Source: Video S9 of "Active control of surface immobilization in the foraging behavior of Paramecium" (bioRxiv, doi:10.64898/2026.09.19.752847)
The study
The authors ask why and how the freshwater ciliate Paramecium tetraurelia (strain 51) sometimes stays still on surfaces, using long-term tracking, drugs, a mutant, high-speed imaging, flow measurement and simulation.

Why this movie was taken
It is the comparison condition for recordings of cells that stay on the glass by themselves. Here cells are held on a glass coverslip with the bioadhesive Cell-Tak, in a solution of 4 mM KCl, 1 mM CaCl2 and Tris buffer with 11.5 mM NaCl added. The liquid is seeded with 1 µm polystyrene beads that trace fluid motion; nothing is fluorescent. Transmitted light, inverted microscope, 20x, seen from below; focus is meant to be near the cell's anterior end, close to the glass. Such recordings were taken at 92-245 frames per second; the exact rate, playback speed and scale are not given, and no clock or scale bar is visible in the two frames checked. The first and last frames show different cells and framing (black side bars in the first), so several clips are probably joined; how many is unsure.

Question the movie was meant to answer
How do beads move around a glued cell, where, and how does this compare between its sides?

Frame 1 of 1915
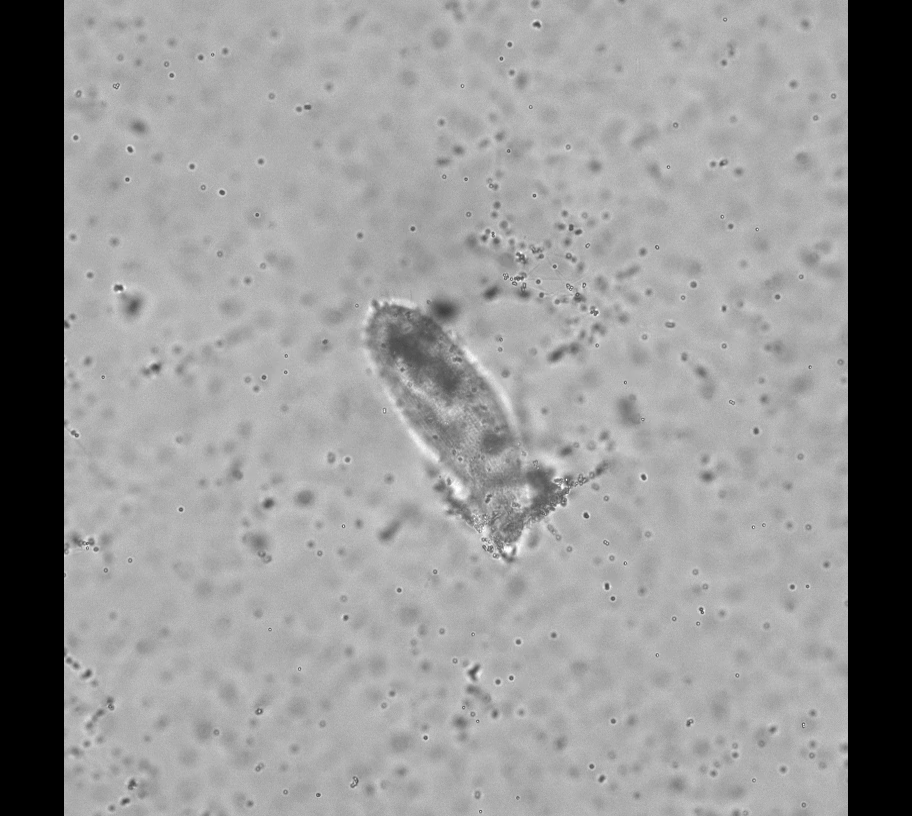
The system is a single Paramecium and the water it drives. Several thousand cilia cover its cortex, and in a free cell they beat in metachronal waves, with power strokes directed mostly toward the rear and somewhat oblique to the body axis. That propels the cell forward along a helix. Oral cilia also draw food particles into the groove on one side of the body. Membrane voltage sets the beat: when voltage-gated calcium channels in the cilia open, calcium entry reverses the stroke. Glue takes away the swimming but not necessarily the beating, so a held cell should act as a pump, and bead paths should show where its cilia push and whether its two flanks differ.

Here the cell keeps its elongated shape and a continuous outline, with dark cytoplasmic masses that are probably food vacuoles and other inclusions, so it looks intact. Beads crowd onto one end, along with a ragged fringe of material. This could be adhesive, secreted material or discharged trichocysts, perhaps loaded by earlier ciliary flow. The opposite end is smooth and rounded, but I cannot yet say which is anterior. Most beads elsewhere are scattered as compact dots. Individual cilia are not resolved, and one frame cannot show whether they are beating.

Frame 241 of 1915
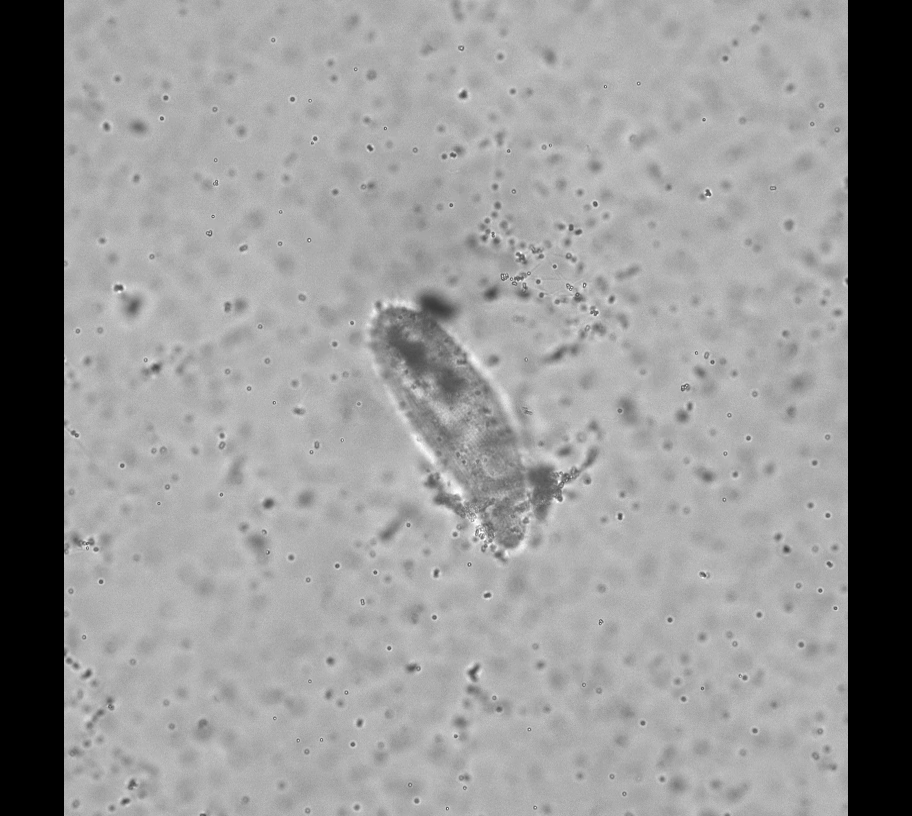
The glued cell works as a pump: it draws water in at its bead-coated end and along one flank, and drives it out past the smooth end. Free beads converge from open water on the coated end, run fastest beside the flank with the larger bead clump, and fan out beyond the smooth end, while stuck clusters stay put. A chamber current would not converge and then diverge around one cell, and diffusion would move a 1 µm bead only a few micrometres in this time, so beating cilia are the drive. With normal rearward strokes, the coated end is anterior. Inflow from farther out is strong beside that flank and absent beside the other.

The tip is still at first, then recoils twice, near frames 101 and 153, each time for only a few frames. After the first recoil a rounded cell tip emerges where a pointed, bead-lined web had been, and a nearby dark inclusion fades, so the cell probably tilted slightly within its attachments. Flow falls almost to nothing during each recoil and then recovers. The cilia therefore faltered or briefly changed their stroke, and the recoil was not just glue slipping under steady force. The ragged fringe looks like external material gripping this end.

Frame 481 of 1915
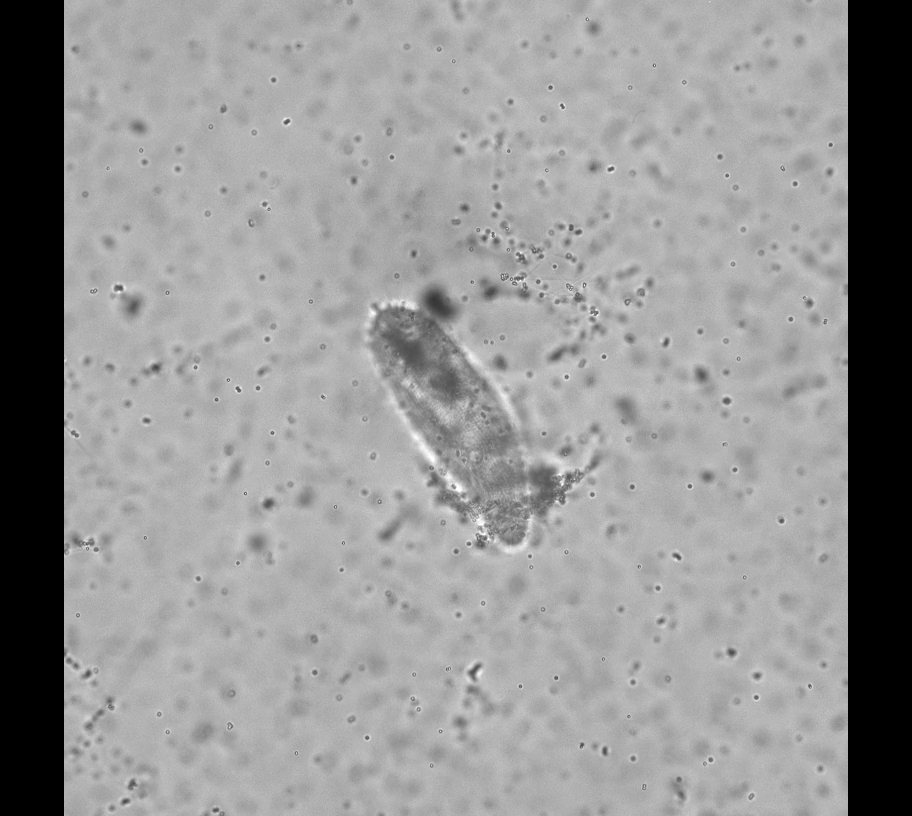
The cell briefly reverses its cilia and jerks backward in its tether. A smaller jerk comes near frame 317. Around frames 337-345 the tip is pulled in, and beads beyond the smooth end, which had been leaving the cell, turn and run toward it, while beads near the coated end are pushed away. At the same moment the smooth end shifts slightly backward, as reversed thrust would do. This fits the known avoiding reaction, in which calcium entering the cilia reverses the beat for a fraction of a second [PMC9946239], although calcium is not reported here.

Outflow behind the cell returns within about ten frames, but the coated end stays blunt and ringed by beads, with a string sticking outward, until about frame 365. The rounded tip then re-emerges, is pulled in again near frames 389-397, and comes out by frame 405, where it stays. The posture therefore outlasts the reversal, probably because the sticky material holds the end until forward thrust frees it. The dark masses toward the smooth end hardly move, so most of the deformation is near the tip.

Between events the flow keeps its forward pattern, into the coated end and out past the smooth one. A fine fringe at the smooth end is probably cilia, not resolved stroke by stroke.

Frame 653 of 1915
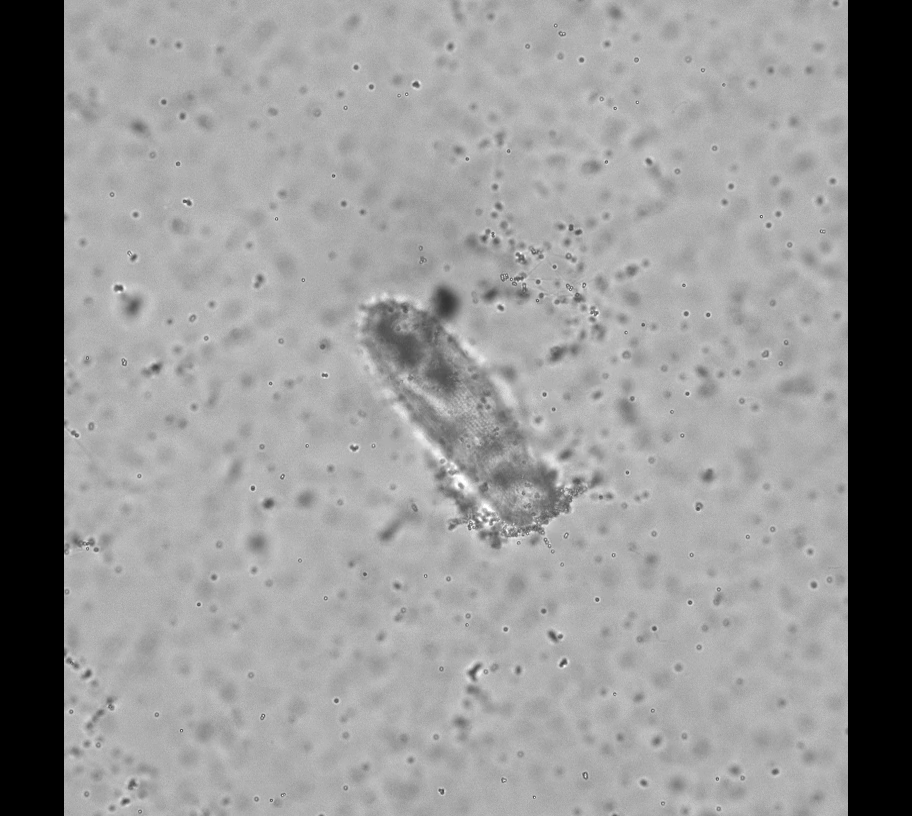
The cell reverses its cilia a second time, and its anterior end is pulled in again. Until about frame 577 the tip is steady and the forward flow is among the strongest for this cell. Then, at frames 581-589, the flow field flips: beads run in toward the smooth end and out from the coated end. The whole cell steps back by about a hundredth of its length, and the end turns broad and blunt, ringed by beads, with a short string of them sticking outward. The flow turns before the end is fully blunt and the thrust points backward, so a brief beat reversal, probably calcium-triggered, explains the jerk better than adhesive slipping under steady force. Stuck bead clusters do not shift, so the stage did not move.

Forward outflow returns within about ten frames. The tip re-emerges at frames 601-605, is pulled in again at frame 609, stays blunt until about frame 641 and is shifting again at the end, so it keeps switching and has not settled. Flow is weaker and more variable during this series than before it. Fine striations at mid-body, probably rows of ciliary units, are clearer, consistent with a slight tilt.

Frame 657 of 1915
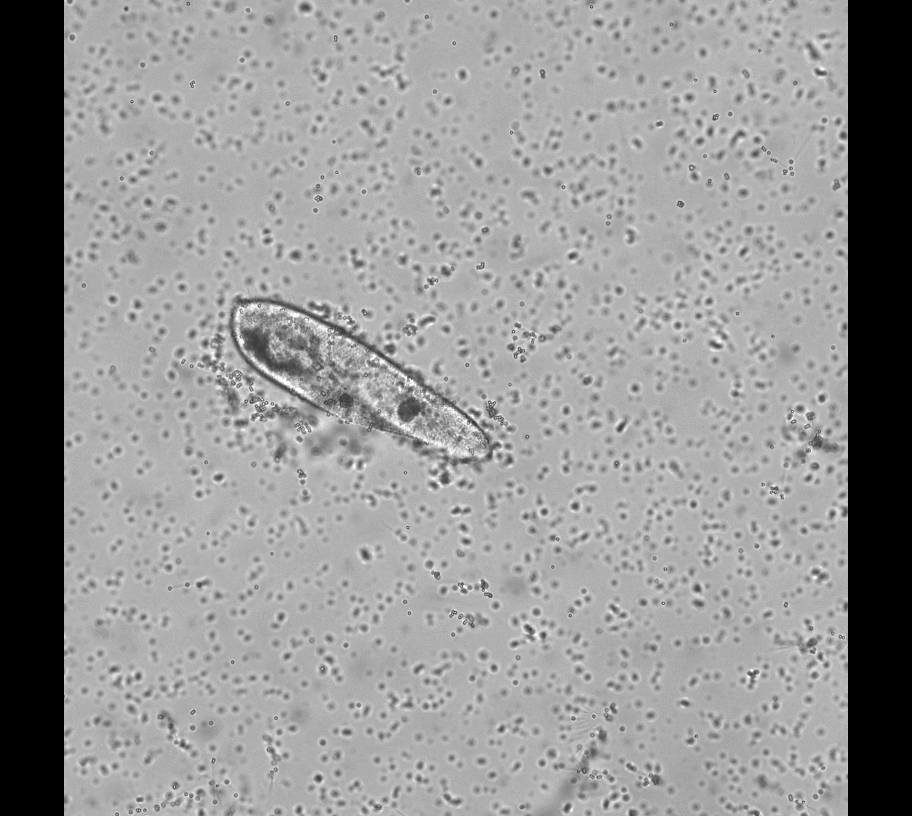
The movie has cut to a different glued cell, so the change of shape, position and surroundings is not a response of the first one. This cell is probably intact: its outline is smooth and continuous, and it encloses granular cytoplasm, two compact dark inclusions, probably food vacuoles, and a larger dark mass at the broad end. One flank dips between mid-body and the narrower end, with a darker wedge at the dip. This is probably the oral groove leading to the mouth, which would make the narrower end anterior and would give the two flanks different ciliature to compare.

Beads are much denser here, but many are blurred and may be stuck to a surface, so density alone does not mean the flow is better sampled. Clusters flank the broad end, and blurred material lies beside the presumed oral side. Fine needles radiating from debris on the glass are probably discharged trichocysts. The cell holds still over these few frames, too briefly to judge ciliary beating or flow.

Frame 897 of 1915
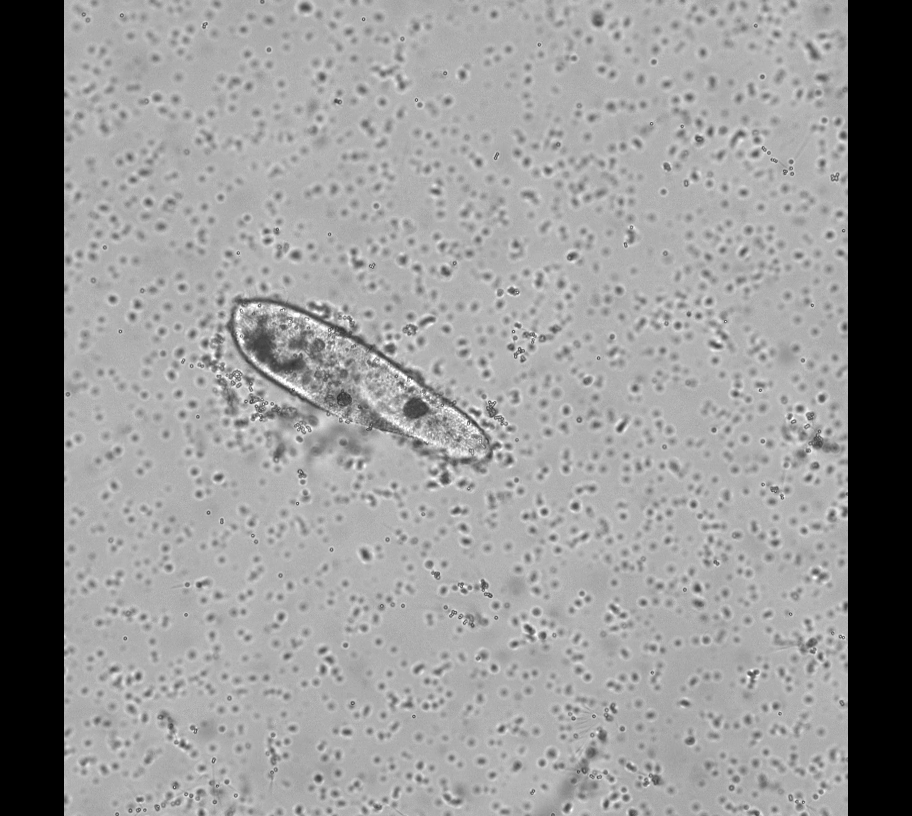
The glued cell pumps steadily, and its two flanks do not do the same thing. Free beads ahead of the narrow end stream toward it. Along the flank opposite the presumed oral side they rush in toward the body, at about one cell length per 110 frames, while beside the presumed oral flank they drift away at about half that speed. Water leaves past the broad end. With normal rearward strokes the narrow end is anterior, as the oral groove suggested. The flank difference could come from the oral ciliature, but a tilted body or the material beside the oral flank could also produce it. Most blurred beads do not move, so they are probably stuck to a surface and do not trace flow.

Inside the body the cytoplasm rearranges while the outline, both ends and the indented flank stay put. The dark mass at the broad end loosens into an arc, round vesicles become distinct beside it, and the large inclusion near the narrow end shifts slightly toward that end while its smaller neighbour barely moves. Unequal movement inside a fixed cortex points to cyclosis, the streaming that carries food vacuoles round a Paramecium, more than to a roll of the cell. Unlike the first cell, this one shows no posture jump and no flow reversal.

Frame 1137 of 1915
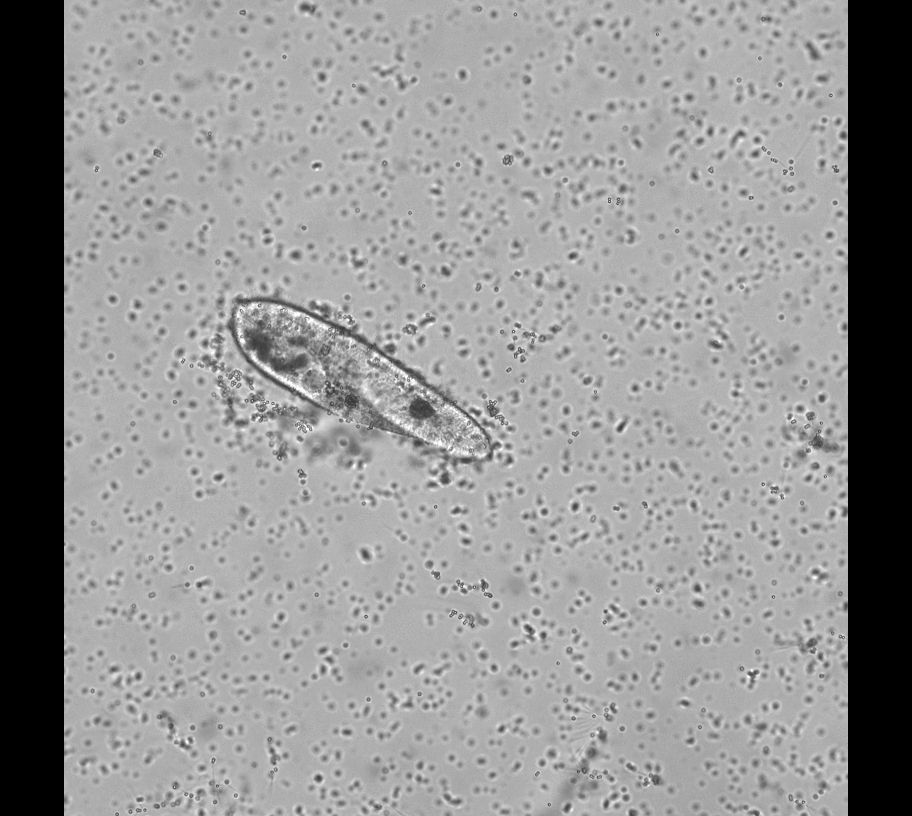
The ciliary pump runs on unchanged while the cytoplasm streams inside a fixed cortex. Beads still approach the narrow end, rush in along the flank opposite the presumed oral side at about one cell length per 95 frames, and leave past the broad end. Beside the presumed oral flank they again drift outward, more slowly. The same pattern in a second stretch means the flank difference is a steady property of this cell in this position, though its cause is not shown.

Both compact inclusions creep toward the narrow end, mostly in the second half and by a similar small distance, about a fiftieth of the cell's length, while the outline and tip barely move. The smaller one now joins a movement that it hardly shared before. Near mid-body the round vesicles rearrange, and a cluster of fine, bead-like grains becomes distinct beside the smaller inclusion. Meanwhile the dark arc at the broad end largely persists, so the cytoplasm is not moving as one block. This supports cyclosis, which in Paramecium is known to carry food vacuoles. Paramecium readily swallows beads of this size, so the cluster could be a bead-filled vacuole, although crystals or beads against the cell surface could look similar.

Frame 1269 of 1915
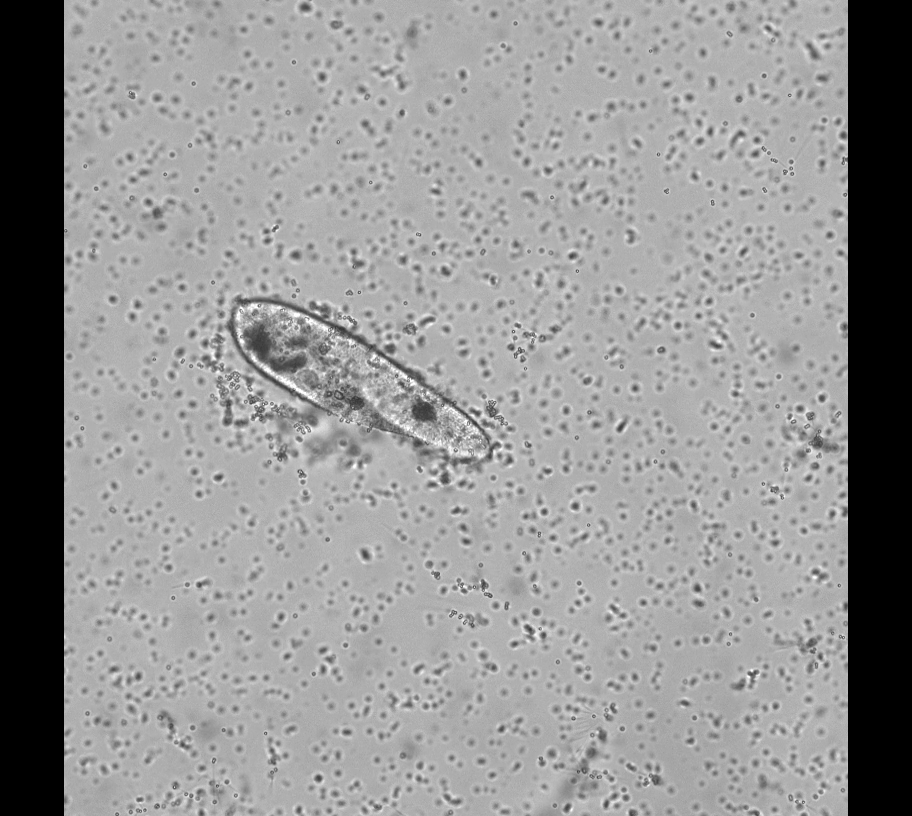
The beating cilia of this glued cell still draw water toward the flank opposite the presumed oral side and drive it toward the broad end. One floating bead aggregate shows the whole route: it drifts slowly inward from open water, speeds up as it nears mid-body, runs along the flank, passes the broad end as a blurred clump and slows beyond it. The blur suggests it also changed depth. Single beads follow the same path, about one cell length per 90 frames at their fastest, while the fewer beads tracked beside the presumed oral flank move away at less than half that speed. A uniform chamber current would not accelerate near the cell and differ between its sides, so ciliary pumping is the explanation. If the beat is normal, with power strokes toward the rear, this direction makes the narrow end anterior.

Cyclosis continues inside the fixed cortex: the smaller inclusion creeps farther toward the narrow end than the larger one, and the adjacent grains become sharper. One of them shows an angular outline, so crystals are at least as likely as swallowed beads.

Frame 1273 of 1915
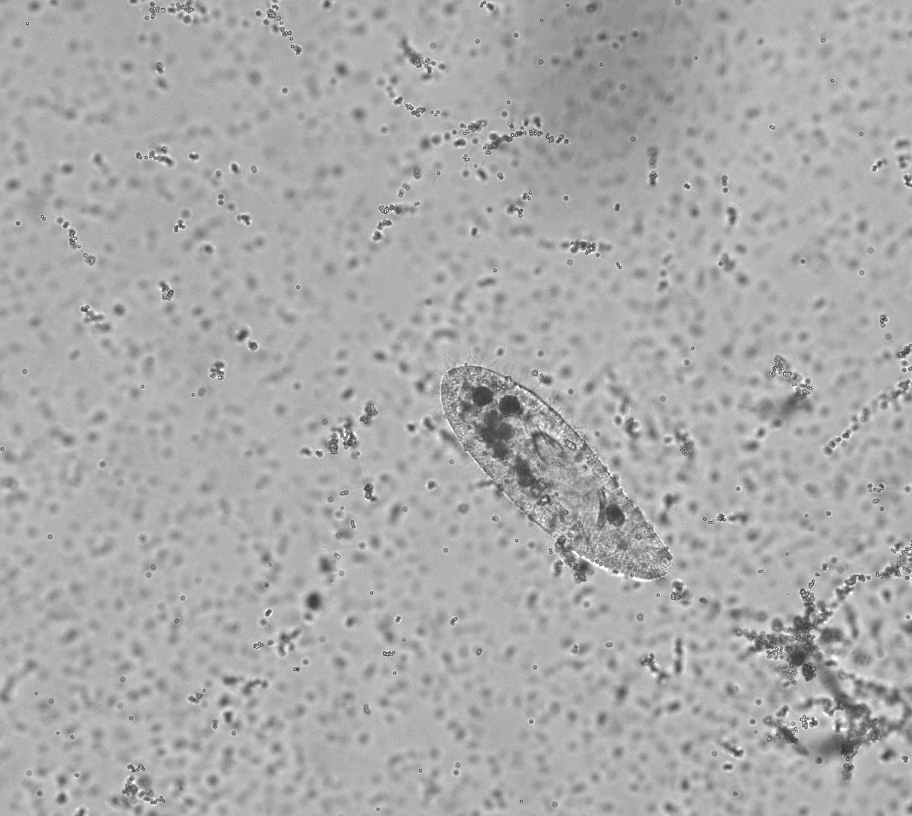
The movie has cut to a third glued cell, so none of the differences in shape, vacuoles or surroundings is a response of the second. This cell looks intact: a thin, continuous cortex encloses granular cytoplasm, with compact dark inclusions at both ends, probably food vacuoles, and irregular dark masses along one flank. An elongated, dark-rimmed profile lies near mid-body. It may be the buccal cavity, which would turn the oral surface partly toward the glass, but a vacuole could look similar, so I cannot yet assign anterior or the oral side.

Fine hairs along the flank beside this profile are probably cilia. Fewer beads crowd this cell than the second; many form strings on the glass, perhaps caught on adhesive or secreted strands, and those would not trace flow. The interval after the cut is too brief to judge beating, pumping or cyclosis.

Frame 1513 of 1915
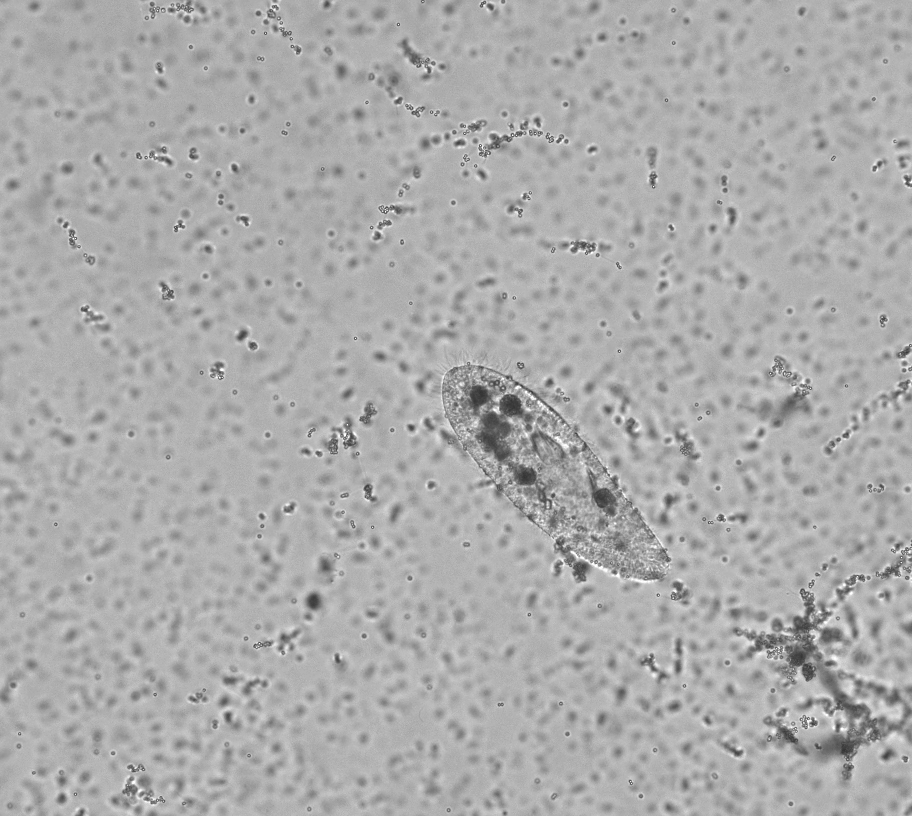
The glued cell bails itself out with a working contractile vacuole while its cilia pump water past it. Beside the food-vacuole-like inclusion nearer the narrow end, a bright spot appears near frame 1297, grows steadily in place, and is gone within about four frames near 1475. Slow filling, abrupt loss and a fixed site are what a contractile vacuole does when it collects osmotic water and expels it through its cortical pore.

Beads stream in toward both flanks at similar speeds, fastest beside the body, and leave past the rounded end. A small group coming from open water toward the presumed buccal flank is part of this inflow. With normal rearward strokes, the narrow end is anterior. Cilia stand out as hairs around the rounded end, but their strokes are not resolved.

That inclusion hardly moves at first, then travels along its flank toward mid-body, about a fifteenth of the cell's length in all, whereas the pair at the rounded end stays. The outline and the dark-rimmed profile hold position, so cyclosis is likelier than a roll, and an anchored buccal cavity remains plausible. A star-like figure near mid-body could be a crystal cluster.

A free neighbour shows what the glue prevents: it comes near the glass, turns end-on, disturbs the nearby beads briefly and swims off.

